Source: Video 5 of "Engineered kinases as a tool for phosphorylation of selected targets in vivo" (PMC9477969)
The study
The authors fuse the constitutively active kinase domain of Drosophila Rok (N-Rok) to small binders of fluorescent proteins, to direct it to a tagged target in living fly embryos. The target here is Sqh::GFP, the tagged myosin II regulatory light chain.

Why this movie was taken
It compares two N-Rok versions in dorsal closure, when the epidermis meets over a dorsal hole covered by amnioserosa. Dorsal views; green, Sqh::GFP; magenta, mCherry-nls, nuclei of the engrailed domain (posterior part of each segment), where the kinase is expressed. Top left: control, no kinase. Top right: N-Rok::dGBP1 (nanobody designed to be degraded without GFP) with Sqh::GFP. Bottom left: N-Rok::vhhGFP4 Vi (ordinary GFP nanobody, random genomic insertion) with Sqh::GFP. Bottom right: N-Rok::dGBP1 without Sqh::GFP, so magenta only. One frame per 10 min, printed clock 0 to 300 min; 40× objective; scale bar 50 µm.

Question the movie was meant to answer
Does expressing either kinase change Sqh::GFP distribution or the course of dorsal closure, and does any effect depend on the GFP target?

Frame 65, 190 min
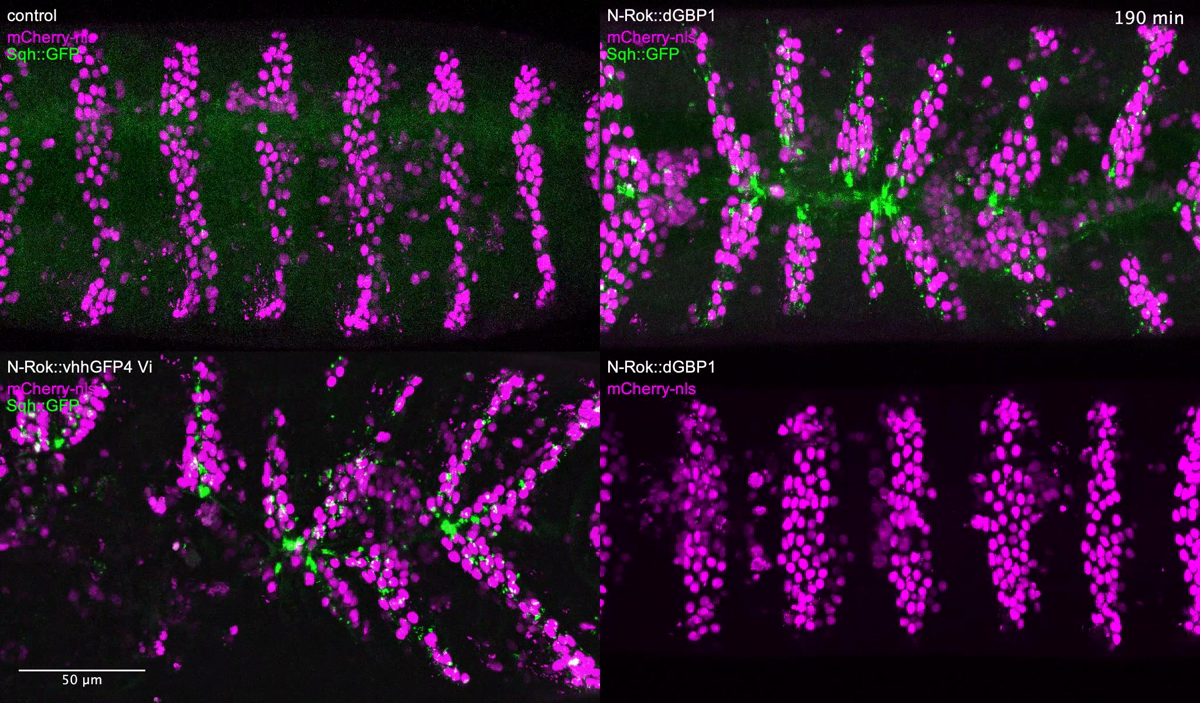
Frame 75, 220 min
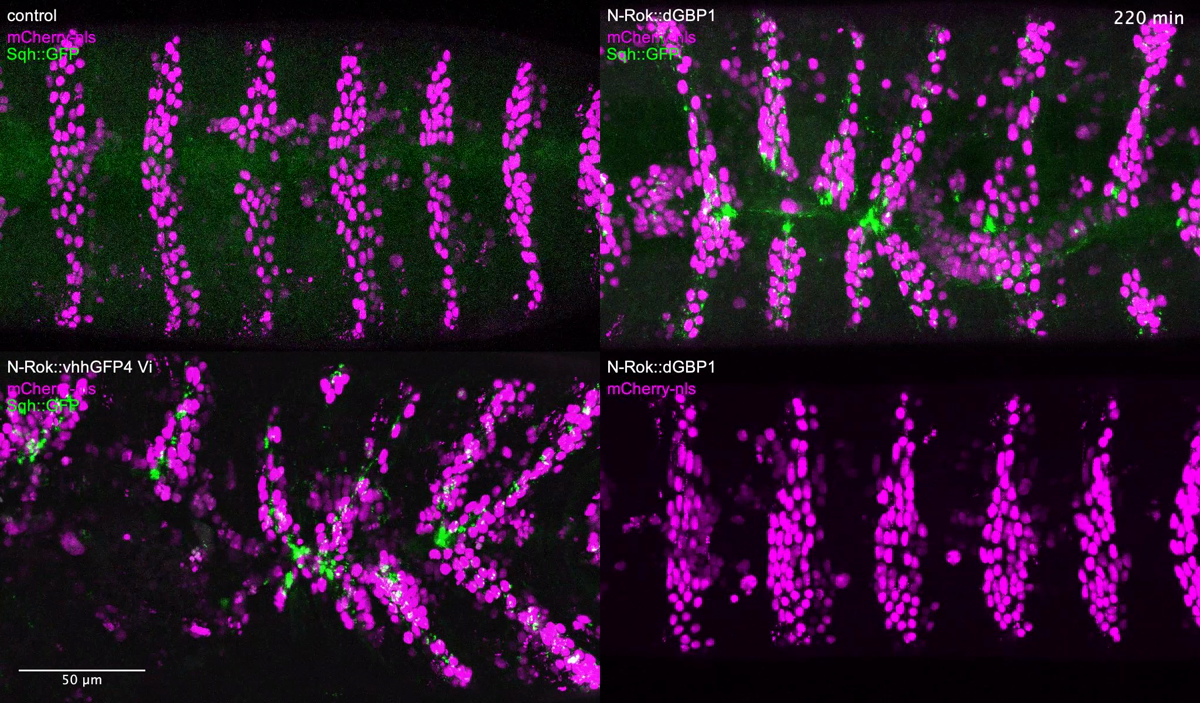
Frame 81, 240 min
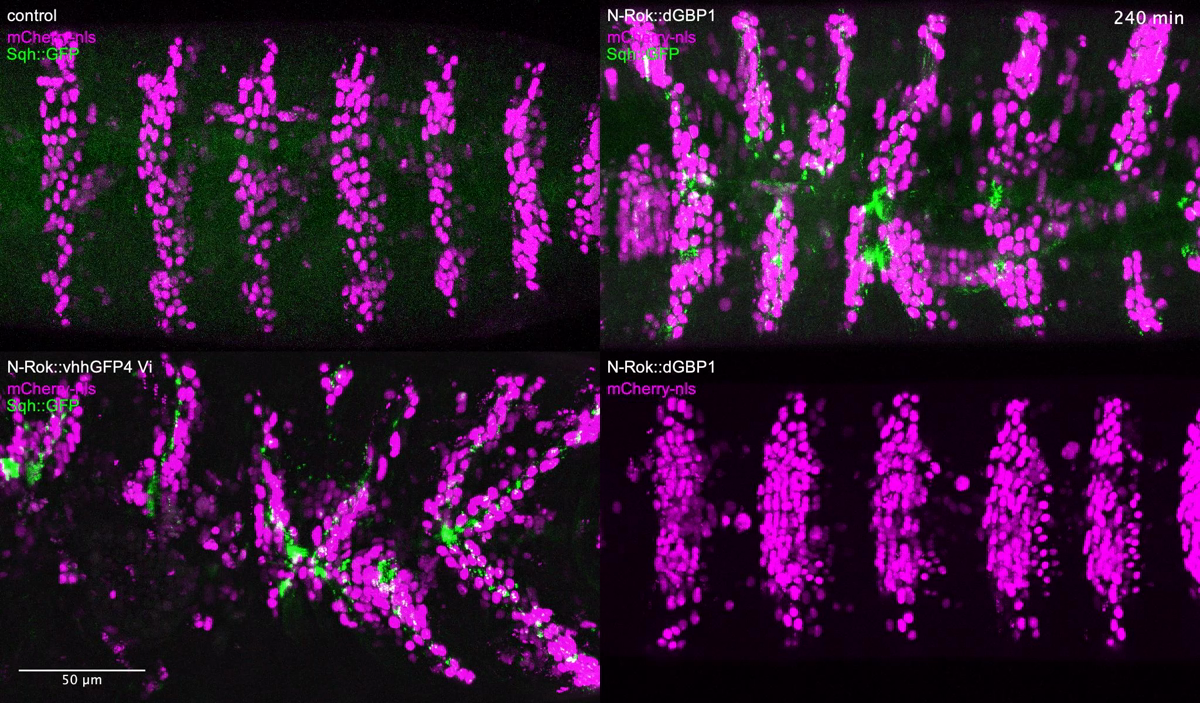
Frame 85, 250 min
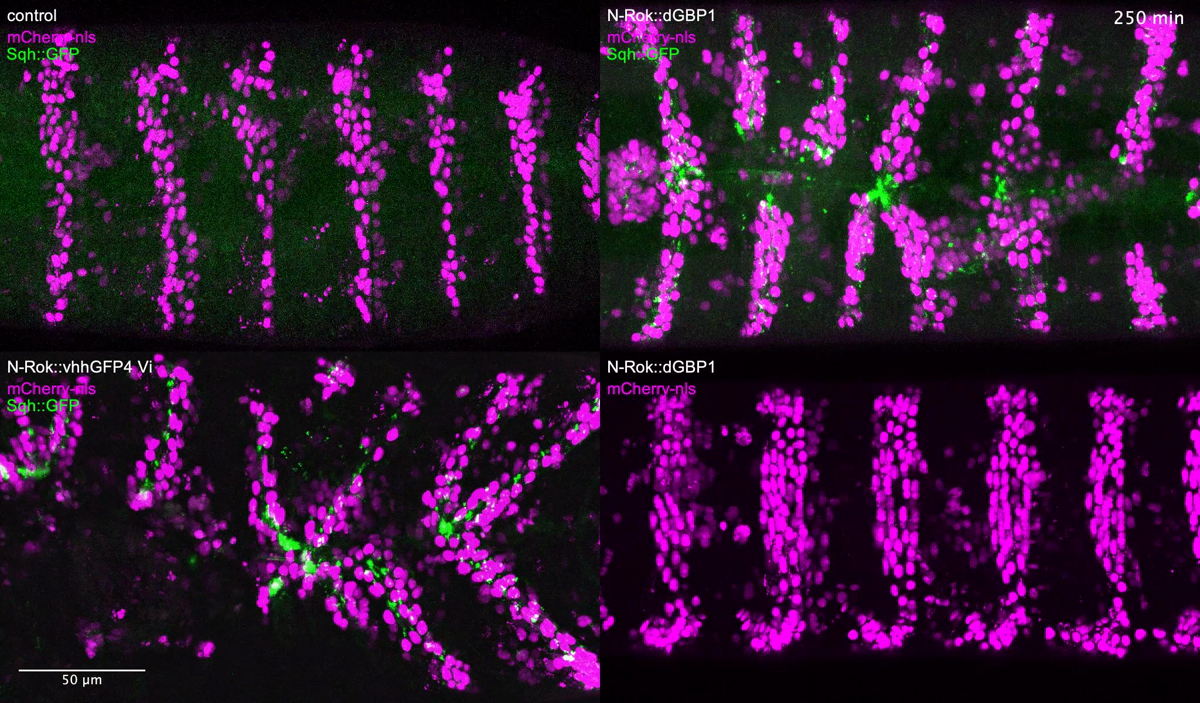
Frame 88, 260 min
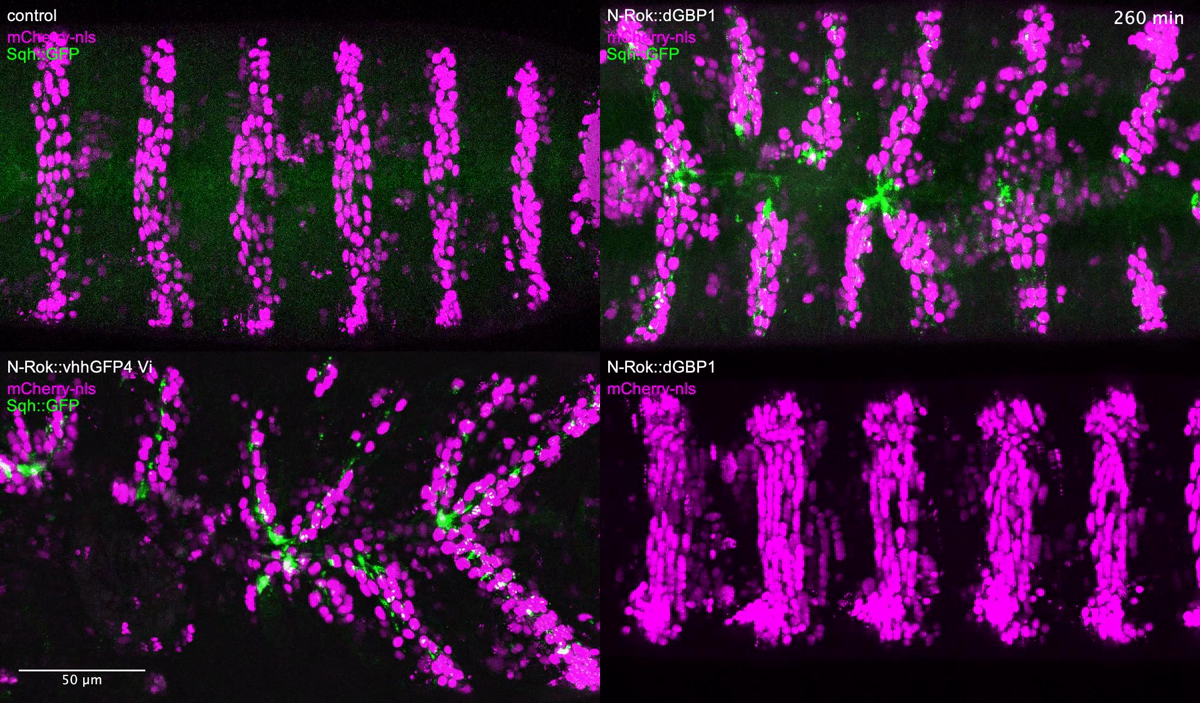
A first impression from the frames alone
Two neighbouring engrailed stripes of one flank join at one myosin focus and face a single opposing stripe, so the unmarked leading edge between them is pinched out of the seam. Seen: an inverted Y forms by about 190-210 min around one Sqh::GFP clump and holds to 300 min, while a partner stripe of the other flank ends free. Known: closure normally pairs stripes segment by segment. Inference: engrailed cells with excess myosin pull towards each other and shorten, bury or expel the anterior-compartment edge cells between them, so contractility overrides segment matching. The loss of unmarked edge cells is the less expected part, because those cells carry no kinase.

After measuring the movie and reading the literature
Overactive myosin knots neighbouring fly body stripes together
In 2 of 4 fly embryos with over-activated myosin in body stripes, the tips of two neighbouring stripes on one side ended at one myosin knot on the closing seam; in the embryo examined most closely they faced a single opposing stripe, but what happens to the unmarked cells between them cannot be seen.

What cannot be tested comes first. No force was measured and the unmarked cells have no membrane or nuclear label, so the first reader's claim that they are buried or expelled is open.

In dorsal closure each engrailed stripe normally joins its counterpart across the midline. In the embryo expressing N-Rok::dGBP1 with Sqh::GFP, two neighbouring lower stripes end at one myosin clump with one upper stripe. This inverted Y lasts from about 190 to 300 min, while the next upper stripe ends free. It holds in unsmeared frames. It concerns 1 of 8 neighbouring pairs in view, at the moving posterior corner.

Convergence begins earlier than stated. The two tip foci are 23 µm apart at 100 min, 17 at 140, 11 at 160 and 4-5 from 190. The next edge forward stays at 27-36 µm over that time. The opposing edge is 31 µm at 160 min, though it too falls to 15 at 190-210 before reading 22.5. Away from the seam the stripes remain 27-32 µm apart, so the unmarked tissue becomes a wedge with a very short dorsal edge. A bright myosin line bridges the foci at 100-150 min, but at 160-170 min it is no brighter than the opposing edge. Shortening along the edge fits best; zipping of flanks out of step remains a real rival, since the other seven pairs also carry foci and did not join.

A two-into-one junction is clear in 2 of 4 embryos with targeted kinase: this one and Video 1's N-Rok::vhhGFP4 (26 to 5 µm). The Vi embryo converges only from 16 to 12 µm, unsteadily, and the glued Video 4 embryo stays open with radial stars. It was seen in 0 of 6 inactive or untargeted embryos. Frequency beyond these embryos is unknown.

Retained cells that narrow or fold explain the vanishing edge as well as loss does, and more simply. Movement of anterior cells into the stripe is also possible.

The source reports foci, extra cables, local invaginations and abnormal closure; its Fig. 4e at 200 min shows this very junction without remark. The nearest result I opened, PMC6469929, used the same driver and found same-side and non-partner fusions when myosin was weakened in the stripes. What is left as new is the same outcome when myosin is over-activated, with a visible knot and a selectively shortened edge. It is a new case of a known kind, of modest interest.

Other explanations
1. Fate of the unmarked edge cells: kept, but narrowed or wedged dorsally, or folded under the focus. For: unmarked tissue fills the wedge up to the knot, lateral spacing is normal, and the paper describes local invaginations. Against: nothing decisive. About 65% for the fate.
2. Unmarked cells extruded or dying. For: the projected edge falls to about 4 µm. Against: no membrane or death marker and no debris clearly tied to the edge. About 15%. Cell exchange along the edge, or anterior cells switching to engrailed (known mixer cells), makes up the rest.
3. Registration error only: zipping of flanks out of step, without active pulling. For: flanks start offset, the embryo is tilted, only the pair at the canthus joins (1 of 8), and T3-T4 shortens too. Against: B3-B4 shortens before contact while B2-B3 does not. About 30%; it can also act together with pulling.
4. Artefact of projection, movement or repeated frames. Smearing affects frames 68-69 and 81 only; the Y is stable across clean frames. Under 5% for the junction; projection could still shorten the apparent edge.

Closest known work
PMC6469929 (eLife 2019, opened by keyword): same process and same enGal4 driver. Dominant-negative myosin heavy chain (ZipDN), and less often non-phosphorylatable Sqh (SqhAA), in engrailed stripes gave 'fusions with ipsilateral or non-partner contralateral stripes' (its Fig. 4D-E, legend read, figure not seen). It also reports that unmarked interstripes normally match front widths and did not significantly do so when ZipDN was expressed in the stripes. Different: myosin activity is lowered there, raised here; SqhEE was used only in leading-edge cells and gave a straight seam; no myosin knot joining two tips in the passages read. Left as new: the same outcome with raised activity (2 of 4 embryos) and a selectively shortened edge, measured closely in one embryo.
PMC7665897 (opened by keyword): segment misalignment in steppke mutants; says sealing can be hindered by hyper-contractile tissue; no two-into-one stripe junction in the passages read.
PMC2882433 (abstract opening only): anterior cells cross the boundary and turn on engrailed, an alternative fate for edge cells.
PMC9477969 is the source.

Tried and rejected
Loss or expulsion of unmarked cells: brightened zooms show only dark unmarked tissue in the wedge, with no outlines to count; cannot be run on this movie. Green intensity after 170 min as a cable measure: dropped, because it samples the merged focus. Automatic stripe peaks: usable in aligned controls, unreliable in tilted kinase panels and in V1 no-Sqh::GFP (one spacing of 23 µm there). B3 at 80 min: focus lay inside the stripe, so distances at that time are uncertain. Vi as a full repeat: rejected, 16.2 to 12.1 µm with a rise to 14.7 at 170 min. Frames 68-69 and 81: set aside for movement.

